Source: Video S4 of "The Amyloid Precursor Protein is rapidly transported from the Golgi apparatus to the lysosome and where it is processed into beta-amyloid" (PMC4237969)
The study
The authors switch on a fluorescent tag on the Amyloid Precursor Protein (APP) in the Golgi of single living cells, then follow where the tagged protein goes and how long its signal lasts.

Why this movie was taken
It is the drug-treated counterpart of a movie of untreated cells. An SN56 cell (cholinergic cell line) was pretreated overnight with 0.5 µM L685,458, labelled in the frames as γ-secretase inhibitor X. Blue is GalT-CFP (Golgi), red is LAMP1-mRFP (lysosomes), green is βAPP-paGFP, a shortened APP (last 112 amino acids) with photoactivatable GFP on its cytoplasmic tail; it glows strongly only after 405 nm light. Cleavage by γ-secretase would free the tail and its tag into the cytoplasm. Circles mark the photoactivation sites on the Golgi. For about 15 min, 405 nm pulses alternate with imaging; then the cell is imaged without photoactivation. Single confocal sections, about every 30 s; the printed clock reaches about 1 h. Scale bar 5 µm.

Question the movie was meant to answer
With γ-secretase inhibited, where does the green signal appear over time, and how does it change after photoactivation stops?

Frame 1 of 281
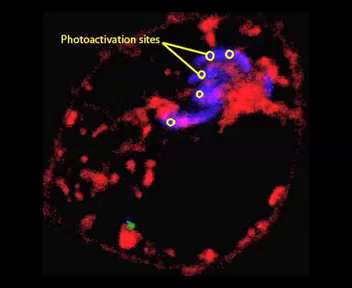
This SN56 cell makes a shortened APP that spans the membrane, with its paGFP-tagged tail facing the cytoplasm. From other work, APP matures through the Golgi, then travels to the cell surface, endosomes or lysosomes. After its ectodomain is trimmed, γ-secretase cuts the remaining stub within the membrane and releases the tail. The overnight inhibitor should block that last cut, leaving the tag anchored to whichever membrane carries it. Lighting APP only in the Golgi therefore sets up a pulse-chase: it asks where that cohort goes and whether its signal persists once no new APP is lit. Later dimming could reflect residual cleavage, lysosomal degradation, bleaching or movement out of the thin section.

At the start, the Golgi is an intact, curving ribbon marked by GalT-CFP, beside a large unlabelled area that is probably the nucleus. LAMP1 fills a dense cluster against the ribbon, scattered compartments and a faint rim, probably LAMP1 at the plasma membrane. Some LAMP1 overlaps the Golgi, either as new protein in transit or as lysosomes too close to resolve. The Golgi shows no visible APP-paGFP signal, even at the circled sites, so the labelled cohort does not yet exist. One small spot beside a distant lysosome is already bright, perhaps autofluorescence or previously activated protein, and cannot count as delivery from this pulse.

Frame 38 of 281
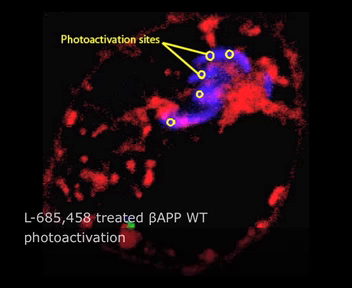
The cell shows no biological change here, and the APP-paGFP cohort has still not clearly appeared: the circled Golgi sites and the rest of the GalT-CFP ribbon carry no convincing signal above stray specks. Every LAMP1 compartment keeps its exact shape and position. Lysosomes in living cells normally jiggle or travel along microtubules within seconds to minutes, so this is most likely one time point held behind the title, not a cell whose traffic has stopped. It therefore says nothing about how fast APP leaves the Golgi or how well the inhibitor works.

The lysosomes near the lower cell edge seem to lose LAMP1 only because the caption's shading covers them; they begin to brighten as it fades. The bright spot beside the distant lysosome also persists unchanged, so it remains part of the baseline against which any Golgi-derived APP must be judged.

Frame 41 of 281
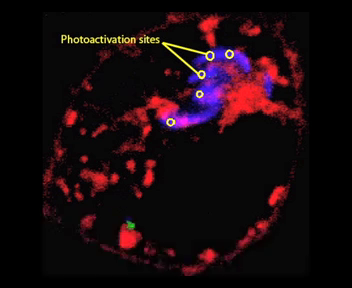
The cell still shows no biological change: the GalT-CFP ribbon and LAMP1 compartments hold their positions, and the circled Golgi sites show no convincing APP-paGFP signal. LAMP1 appears to rise along the lower edge only because the caption has faded, so no lysosomal protein has been delivered there. This is now an unobstructed baseline, with LAMP1 in a large peripheral lysosome, in smaller compartments and along the faint rim of the cell.

The bright spot touching that large lysosome can now be read better, because a trace of GalT-CFP-channel signal lies right beside it. Signal in several channels at one place would fit autofluorescent material, which often builds up in lysosomes, slightly offset if it moved between channel scans. A small Golgi-derived carrier holding both GalT-CFP and already activated APP is also possible. Either way, the spot predates any visible Golgi cohort, so only new APP-paGFP signal can report traffic under γ-secretase inhibition.

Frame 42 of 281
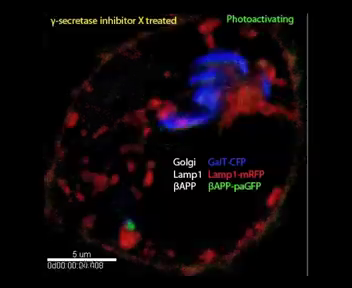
The cell now enters the pulse: 405 nm light is starting to switch on APP-paGFP at the Golgi, but the ribbon still shows no clear APP signal of its own. A faint APP-channel tint has appeared along the cell rim and over the LAMP1 cluster beside the Golgi. The clock is blurred but near zero, and Golgi-to-surface transport usually takes minutes, so this is unlikely to be delivered cargo. More probably it is weak background from paGFP already at those membranes, autofluorescence, or a change in display between the still image and the time series. It should be treated as the new baseline.

LAMP1 looks dimmer nearly everywhere while its compartments keep their places, which fits that display change rather than loss of lysosomal protein. LAMP1 overlap in the middle of the ribbon has largely faded too, so the earlier image probably overstated it; overlap toward the ribbon's lower end remains. The bright spot by the large lysosome persists.

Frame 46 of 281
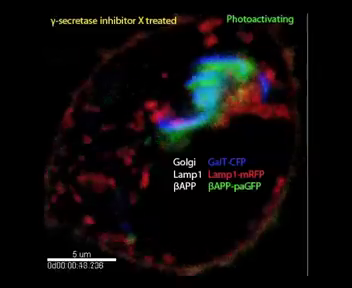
The Golgi now holds a visible cohort of activated APP-paGFP. By 24 s it fills much of the GalT-CFP ribbon, and by 48 s it is brighter and broader along the inner face of the arc. This speed fits 405 nm light switching on resident APP, perhaps helped by diffusion along connected cisternae, rather than new synthesis. A separate GalT-CFP fragment stays largely unlit, so activation is fairly local. APP lies partly offset from GalT-CFP, perhaps in trans-Golgi membranes, though movement between channel scans could add to this.

A GalT-CFP-poor APP patch below the ribbon's lower end becomes more diffuse, possibly as carriers bud or because stray light activated nearby membranes. Weak APP overlap in the adjoining LAMP1 cluster has the same ambiguity, so it is not yet proof of lysosomal delivery.

Lysosomes now shift, confirming live traffic; the large one beside the pre-existing spot has largely left the section, and the spot dims. No obvious cytoplasmic APP haze appears, consistent with the tail staying anchored, but it is early.

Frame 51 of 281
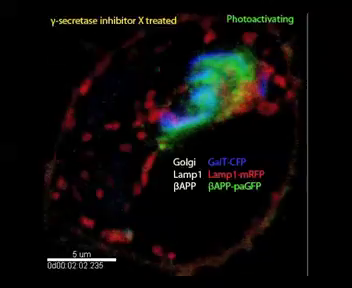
Activated APP-paGFP now seems to be passing from the Golgi into the LAMP1 cluster nested against it. Between about 1.5 and 2 min, APP overlap strengthens and spreads through the part of the cluster facing the ribbon, while LAMP1 compartments farther out stay almost free of it. This gradient would fit short-range transport from the trans-Golgi to lysosomes. Direct activation of APP already in the cluster, or membranes too close to resolve, could add to it, because pulses continue.

The diffuse patch below the ribbon's lower end has become a narrow APP strip along the GalT-CFP ribbon by 1 min 13 s, so it was probably a shifting trans-Golgi membrane more than dispersing carriers. Its tip now overlaps LAMP1, beside a row of lysosomes bordering the probable nucleus.

The large distant lysosome returned with the pre-existing spot still attached, supporting a lysosome-associated source. The rim shows no clear APP gain, and the cytoplasm and probable nucleus remain dark, consistent with little tail release.

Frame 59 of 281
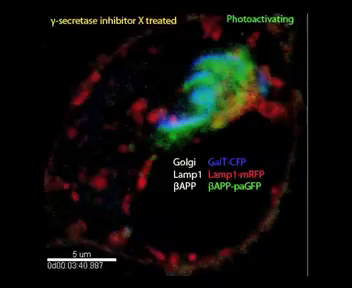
Activated APP-paGFP is extending beyond the main ribbon while pulses keep adding to the Golgi pool. At the ribbon's lower end, the compact APP- and LAMP1-positive tip loosens into a speckled patch by 2 min 51 s, then broadens by 3 min 41 s. This weakens my earlier reading of a simply shifting trans-Golgi membrane: a changing network of tubules and small carriers now seems at least as likely, although moving in and out of the section could contribute.

In the last time point, a small APP spot caps the nearest lysosome in the row beside the probable nucleus, and another touches a LAMP1 compartment farther out. Both could be early deliveries, but each needs to persist. APP overlap also extends along the nuclear side of the LAMP1 cluster, whose outer lobe remains nearly free of it.

The separate GalT-CFP fragment is gaining APP, by transport or stray activation. The cytoplasm and probable nucleus stay dark, still consistent with an anchored tail.

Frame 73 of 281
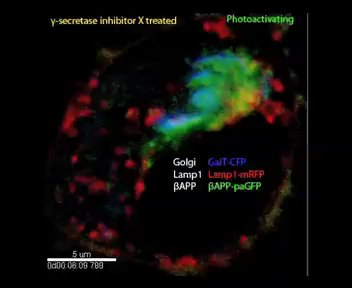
Activated APP-paGFP is now reaching the nearest lysosome in the row beside the probable nucleus. The small cap becomes a larger patch of APP and LAMP1 overlap by 4 min 31 s and persists through 6 min 10 s, when a speckled APP strand nearly void of GalT-CFP links it to the ribbon's lower end. This supports a short route of tubules or carriers from the trans-Golgi, though a late endosome holding both proteins would look the same. The next LAMP1 compartment along stays nearly APP-free, so spread is not uniform. The APP spot at the LAMP1 compartment farther out did not persist, so I no longer count it as a delivery.

APP overlap also strengthens in the outer part of the cluster against the Golgi, while the ring-shaped lysosome beyond stays largely unlabelled. Faint APP specks dot the cytoplasm, probably small carriers, over a weak diffuse haze that has emerged by about 5-6 min. Stray activation of APP in the ER or in small carriers could produce it, and so could a little freed tail. The nucleus, which a small soluble tail-GFP would probably enter, stays dark, so the haze is not good evidence of cleavage. Patches of the rim look slightly more APP-positive, too weakly to establish surface delivery.

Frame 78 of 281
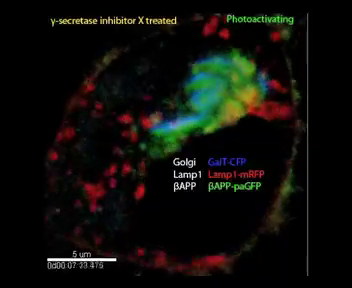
The APP-paGFP leaving the Golgi's lower end is being remodelled, not advancing steadily. Between 6 min 10 s and 7 min 23 s, the speckled strand beside the probable nucleus draws back into a broader, GalT-CFP-poor patch against the ribbon, with one small spot just beyond it. A tubule-and-carrier network at the trans-Golgi could change this way, as could membranes tilting out of the section.

The nearest lysosome separates from the strand as a compact spot of APP and LAMP1 overlap by 6 min 59 s, with a faint APP trail toward its still largely unlabelled neighbour, then dims. Because LAMP1 fades along with APP, it more likely left the section than degraded its cargo. Meanwhile APP appears at the edges of LAMP1 compartments off the ribbon's tip, possibly docking carriers or shared late endosomes.

The ring-shaped lysosome flattens into a streak joining the Golgi-side cluster yet remains nearly APP-free, so contact alone does not share cargo. APP gains along the rim beside the probable nucleus, but LAMP1 brightens there too, so membrane moving into the section remains possible and surface delivery is only suggestive. The weak cytoplasmic haze persists and the nucleus stays dark.

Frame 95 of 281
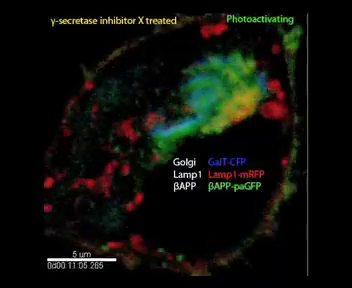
Activated APP-paGFP now appears to be reaching the cell surface while it keeps loading the LAMP1 cluster against the Golgi. The rim beside the probable nucleus gains APP first, reaching a plateau by about 8.5 min without a matching rise in LAMP1. The flared part of the rim nearest the Golgi follows, roughly doubling from about 8.5 to 11 min and ending brighter than the rest. Minutes-long Golgi-to-surface transport fits this, though some rim signal may come from membrane folding into the section or compartments just beneath it.

In the cluster, APP and LAMP1 overlap becomes more extensive, while the neighbouring LAMP1 streak pulls away as a compact body still nearly free of APP. The second lysosome along the nucleus carries an APP cap from about 8 to 10 min, then largely loses it, suggesting transient docking or movement out of focus. New APP spots sit by LAMP1 compartments at the lower rim, perhaps carriers or endosomes.

The faint cytoplasmic haze keeps building, and APP signal grows faster than GalT-CFP there, so it is not just general background. Stray activation of APP in the ER or in unresolved carriers is a likely source while pulses continue. Some freed tail cannot be excluded, but the probable nucleus stays dark.

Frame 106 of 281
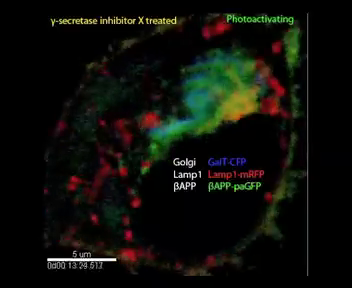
Activated APP-paGFP appears to be reaching small LAMP1 compartments just off the Golgi's lower end. Two of them carry little APP at about 11 min, gain partial APP overlap by about 12 min and show it clearly through 12 min 52 s. By 13 min 29 s, APP and LAMP1 sit side by side on the one nearest the ribbon, while the other keeps only a small APP spot. Carriers docking on lysosomes, or late endosomes with separate domains, would fit this better than complete mixing, though movement between channel scans could also offset the signals.

Lysosomal loading remains selective: a larger LAMP1 compartment farther out stretches from a branched body into a tubule yet stays nearly APP-free, as do most lysosomes along the probable nucleus. The lower-rim APP spots vanish within one time point, so I no longer count them as deliveries.

APP persists along the flared rim and beside the probable nucleus, strengthening the case for surface delivery. The nucleus stays dark, with no clear sign of freed tail.

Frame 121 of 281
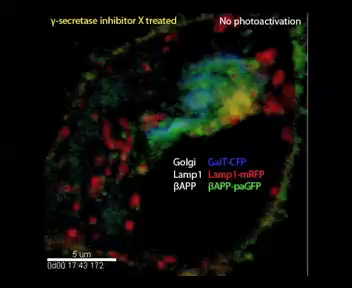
The cell has now entered the chase: 405 nm pulses stop between 15 min 2 s and 15 min 34 s, so no new APP-paGFP is deliberately lit at the Golgi. The activated cohort persists through 17 min 43 s in the GalT-CFP ribbon, the adjoining LAMP1 cluster and the rim. The ribbon dims only slightly at the end, which could be export, bleaching or a focus shift. The cytoplasmic haze that grew during the pulses stops growing once they end and dips slightly. This fits stray activation as its source better than continuing tail release, which should keep feeding it. The nucleus stays dark, although two minutes is too short to judge turnover.

The lysosome nearest the ribbon's lower end changes from adjacent APP and LAMP1 signals to overlap by 14.5 min, and keeps APP into the chase, strengthening the case for delivery. At 15 min 2 s a thin, APP-tinged thread reaches toward its neighbour, which shows slight APP overlap until about 16-17 min; this may be a brief tubule or contact. The APP-rich strand at the ribbon's tip meanwhile shrinks, perhaps as trans-Golgi membrane retracts or empties. Most other LAMP1 compartments remain nearly APP-free.

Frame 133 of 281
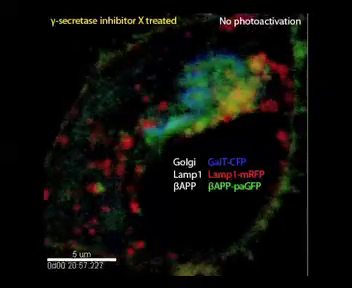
The APP-paGFP cohort is still moving into LAMP1 compartments more than 5 min after pulses ended, so deliberate activation cannot explain these new gains. A LAMP1 body touching the Golgi's outer edge, nearly APP-free at 17 min 43 s, gains APP overlap from about 18 min 48 s and keeps it through 20 min 57 s. Fusion with APP carriers or nearby endosomes would fit, though a neighbouring membrane moving into focus could contribute.

Farther out, an APP spot appears beside a lysosome by 18 min 48 s, stays attached as both shift, and partly overlaps LAMP1 by the end. This is probably a docked carrier or endosome, perhaps beginning to share contents. The APP-bearing lysosome near the ribbon's lower end joins a larger LAMP1 cluster at 19 min 20 s, then its APP weakens, through mixing, degradation or focus.

Golgi and rim APP largely persist, and the probable nucleus stays dark, still consistent with an anchored tail.

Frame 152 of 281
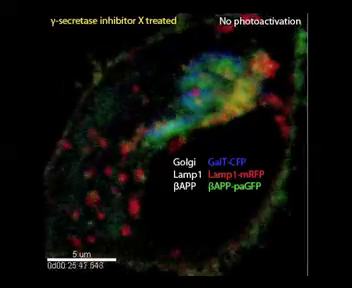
The activated APP cohort is still entering lysosomes, and one docking event now looks like content sharing. Farther from the Golgi, the APP spot stays capped on one side of its lysosome until about 22 min, overlaps LAMP1 by 23 min 8 s, then remains as a weaker, more spread-out signal through 25 min 47 s. A carrier or endosome merging with the lysosome would do this, diluting APP over a larger membrane, and lysosomal degradation could add to the dimming. LAMP1 stays visible, so loss of focus alone explains it less well.

At the Golgi's outer edge, the APP-bearing LAMP1 body joins its APP-poor neighbour by about 23 min, and the combined body ends with less APP relative to LAMP1, fitting mixing or early loss. The cluster's nuclear edge shifts the same way, while its core stays APP-rich.

A lysosome beside the probable nucleus shows intermittent APP overlap, suggestive of new delivery. Golgi and rim APP largely persist, and the nucleus stays dark, so lysosomal turnover could be starting without evident tail release.

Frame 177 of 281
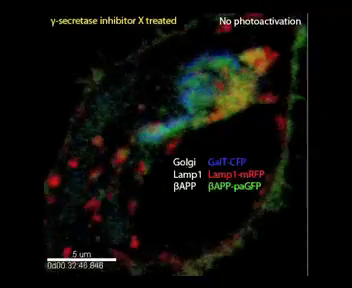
Lysosomes are still receiving APP about 17 min after pulses ended, so delivery continues without deliberate activation. The LAMP1 body at the Golgi's outer edge gains APP from about 29.5 min and is strongly double-labelled on its Golgi-facing side by 31 min 42 s, while its outer tip stays APP-poor. This weakens my suggestion of early loss there; renewed fusion with APP carriers or neighbouring endosomes fits better, though focus may contribute.

The nearest lysosome below the ribbon also gains an APP-rich side by about 30.5 min and keeps it. Its neighbour beside the probable nucleus gains a smaller patch. Two kinds of APP spot with little LAMP1 appear. One beside the row of lysosomes lasts only about 26-27 min, probably a moving carrier. Another, far from the Golgi near the cell's lower edge, hardly moves for 2-3 min from about 27 min and is joined for a time by a second. Holding still that long fits docked carriers or endosomes better than fast transport.

The earlier content-sharing lysosome narrows its APP to a cap by about 30.5 min, then largely loses it while LAMP1 persists. Degradation or separation of an attached carrier could explain that. Golgi and rim pools persist, and the nucleus stays dark, still without evident tail release.

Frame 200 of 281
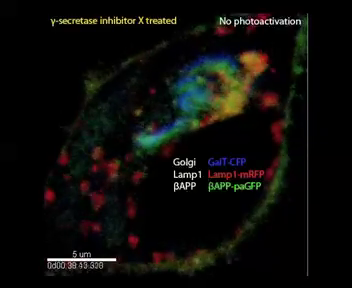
The inhibited cell is now losing APP-paGFP from some lysosomes, while its Golgi and Golgi-side cluster slip only slowly. The lysosome below the ribbon, strongly double-labelled at 33-34 min, keeps APP on one side to about 36.5 min, then turns mostly LAMP1-positive as it crowds against neighbours by 37-39 min. Its neighbour beside the probable nucleus also loses most of its APP patch. Because LAMP1 remains, degradation or dilution by membrane exchange fits better than focus alone. The tag faces the cytoplasm, so degradation would first require the tail to be drawn into intraluminal vesicles, a route known for APP in other cells (PMC4510853). A LAMP1 tubule stretches along the nucleus at about 35 min and later shortens, but stays nearly APP-free.

The LAMP1 body at the Golgi's outer edge becomes more evenly mixed, with slightly less APP relative to LAMP1. A small compartment off the Golgi carries both proteins from about 35 min and persists, probably a late endosome. Golgi APP slips modestly relative to GalT-CFP, as does cluster APP relative to LAMP1, through export, turnover or bleaching.

The cell outline starts to narrow, drawing in on the side away from the nucleus, so the section may be changing too. The nuclear-side flare flattens but keeps APP. The nucleus stays dark, so local loss proceeds without evident tail release.

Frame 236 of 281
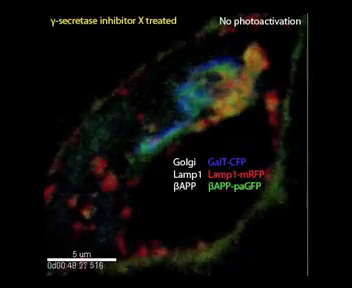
Lysosomes are still acquiring APP nearly half an hour after pulses ended, so delivery and loss are running side by side. A lysosome well away from the Golgi gains an APP patch on one side by about 42 min and carries it through 48 min 27 s as it shifts. This fits a docked carrier or partly merged endosome, though slight signal in other channels leaves autofluorescence possible.

Nearby, several LAMP1 compartments crowd into a branched mass at about 40-42 min, then resolve into two large rounded bodies, probably by fusion and membrane exchange. Their weak APP signal is consistent with the dilution suggested earlier. At the ribbon's lower end, a GalT-CFP-poor APP wisp brightens at about 45-47 min and fades again, perhaps a trans-Golgi tubule, while LAMP1 overlaps the ribbon there.

The cluster stays APP-rich but has about a tenth less APP relative to LAMP1 than at 39 min, pointing to slow loss. The cell keeps narrowing: the edge away from the nucleus moves in by about 1 µm, and the rim flare nearest the Golgi flattens and dims in both APP and LAMP1 while others form along the nuclear side. Cell contraction or a drifting section could do this, so the dimmer flare need not mean APP left the surface. The nucleus remains dark, so persistent membrane-associated APP still fits blocked tail release.

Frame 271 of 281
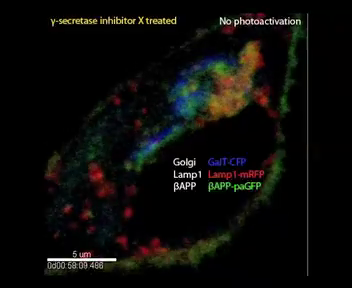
About 43 min after pulses ended, the inhibited cell still holds much of its activated APP-paGFP in the Golgi, the LAMP1 cluster and along the rim, but it is losing it slowly. The cluster now carries about a third less APP relative to LAMP1 than when pulses stopped, and the Golgi is lower relative to GalT-CFP. Bleaching may add to turnover. The APP- and LAMP1-positive cluster partly fills the gap facing the Golgi, probably as endosomes and lysosomes rearrange. Small spots carrying APP and some LAMP1 persist within the GalT-CFP lobe and at the ribbon's lower tip from about 53 min, perhaps late endosomes or trans-Golgi carriers.

A lysosome between the cluster and the rim moves up against the cluster by 56-58 min yet stays mostly APP-poor, so contact again does not guarantee content sharing. The distant lysosome's APP patch weakens but remains, fitting slow degradation or mixing, with bleaching or focus also possible.

The cell outline narrows a little further, APP remains along the Golgi-side rim, and the nucleus stays dark. Prolonged membrane retention fits blocked tail release: in the untreated companion cell, perinuclear APP signal is nearly back to its starting level by this time, although that is one cell against one.

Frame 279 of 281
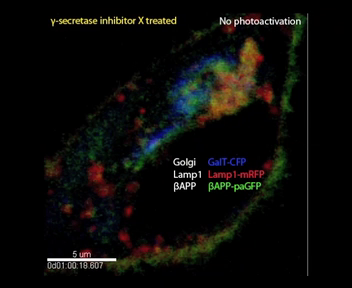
The inhibited cell ends the chase in nearly the same state: about 45 min after pulses stopped, activated APP-paGFP still occupies the Golgi, the adjoining LAMP1 cluster and the rim. None of these pools clearly falls between 58 min and 1 h, but two minutes is too short to say that loss has stopped. The finer cytoplasmic speckle at the end appears abruptly in several channels with a sharper image, so it is not evidence of freed tail; the nucleus remains dark.

The lysosome that had moved against the cluster becomes more compact and edges slightly away, still APP-poor, so its contact was probably brief tethering without detectable content sharing. The distant lysosomes keep only partial APP signal.

Overall, APP leaves the Golgi for lysosomes and probably the surface. Around the Golgi and cluster, about half of the signal gained during the pulses remains at 1 h. The untreated companion cell keeps almost none there, so the retention fits blocked γ-secretase cleavage. The loss that still occurs could be degradation, mixing, export, residual cleavage or bleaching, so a turnover rate cannot be read from this movie alone.

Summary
APP moves from the Golgi along membrane routes to lysosomes and probably the cell surface. Inhibiting γ-secretase should leave its paGFP-tagged tail anchored. Pulses lit a Golgi cohort by 24–48 s. By about 2 min, APP overlapped LAMP1 in the cluster against the ribbon, although direct activation there may have contributed. A nearby lysosome gained APP from about 4.5 min. Rim signal rose beside the nucleus from about 7 to 8.5 min, then in the flare nearest the Golgi by 11 min. A weak cytoplasmic haze grew during the pulses and stopped growing when they ended. It is more likely stray activation than freed tail, and a similar rise is seen in the nocodazole-treated companion cell.

Pulses stopped at about 15 min, but LAMP1 compartments kept gaining APP at 18–23 min, about 30 min and about 42 min, probably by fusion with carriers or endosomes. Some later lost APP while keeping LAMP1, notably at 36–39 min, which fits degradation or mixing. The main cluster lost about a third of its APP relative to LAMP1 by 1 h, and the Golgi also fell relative to GalT-CFP. The cell narrowed after about 33 min, so focus may contribute. The probable nucleus stayed dark throughout. Delivery and slow loss thus overlapped, and much of the APP stayed on membranes.

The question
APP signal appears in the Golgi first (frame 46), then the LAMP1 cluster (frames 51–95), selected separate lysosomes (frames 73–133) and the rim (frames 78–106). After photoactivation stops it declines slowly without vanishing (frames 121, 177, 279). Around the Golgi and cluster, about half of the signal gained during the pulses remains at 1 h, spread over both. In the untreated companion movie, the same measure is almost back to its starting level by 1 h while LAMP1 persists there. The contrast fits blocked γ-secretase cleavage keeping the tag on membranes. It is one cell against one, with different LAMP1 levels. Bleaching, focus, continued Golgi export and possible stray activation prevent a turnover rate, and a little diffuse free tail could hide in the haze.

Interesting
1. Lysosomes load APP unequally. The Golgi-side cluster fills while LAMP1 compartments touching it stay APP-poor (frames 78, 95, 271). One body at the Golgi's outer edge doubles its APP relative to LAMP1 during the chase while the cluster's falls, until the two match (frames 112–279), so some compartments may slowly exchange content. I am fairly sure of the difference, unsure of the cause. Rab7, cathepsin-activity and acidity probes, with VAMP7 or HOPS depletion, would test this.

2. APP occupies a GalT-CFP-poor strip and changing speckled patch at the ribbon's lower end (frames 51, 95), with APP still beside GalT-CFP there at frame 279. This may be a trans-Golgi exit site; AP-3 is reported to carry APP from Golgi to lysosome (PMC5077117). Confidence is moderate, since channel timing and resolution could offset signals. Faster simultaneous imaging with TGN46 and AP-3 would test it.

3. APP persists along a rim whose flares change shape (frames 95–279), raising the possibility that surface APP is re-internalised and feeds later lysosomal gains. Macropinocytosis straight to lysosomes is reported for APP (PMC4501290). Rim enrichment is fairly clear; surface insertion is probable, and the feeding route here is a guess. Surface labelling, TIRF and Arf6 or Rac1 inhibition during the chase would separate this from direct Golgi delivery.

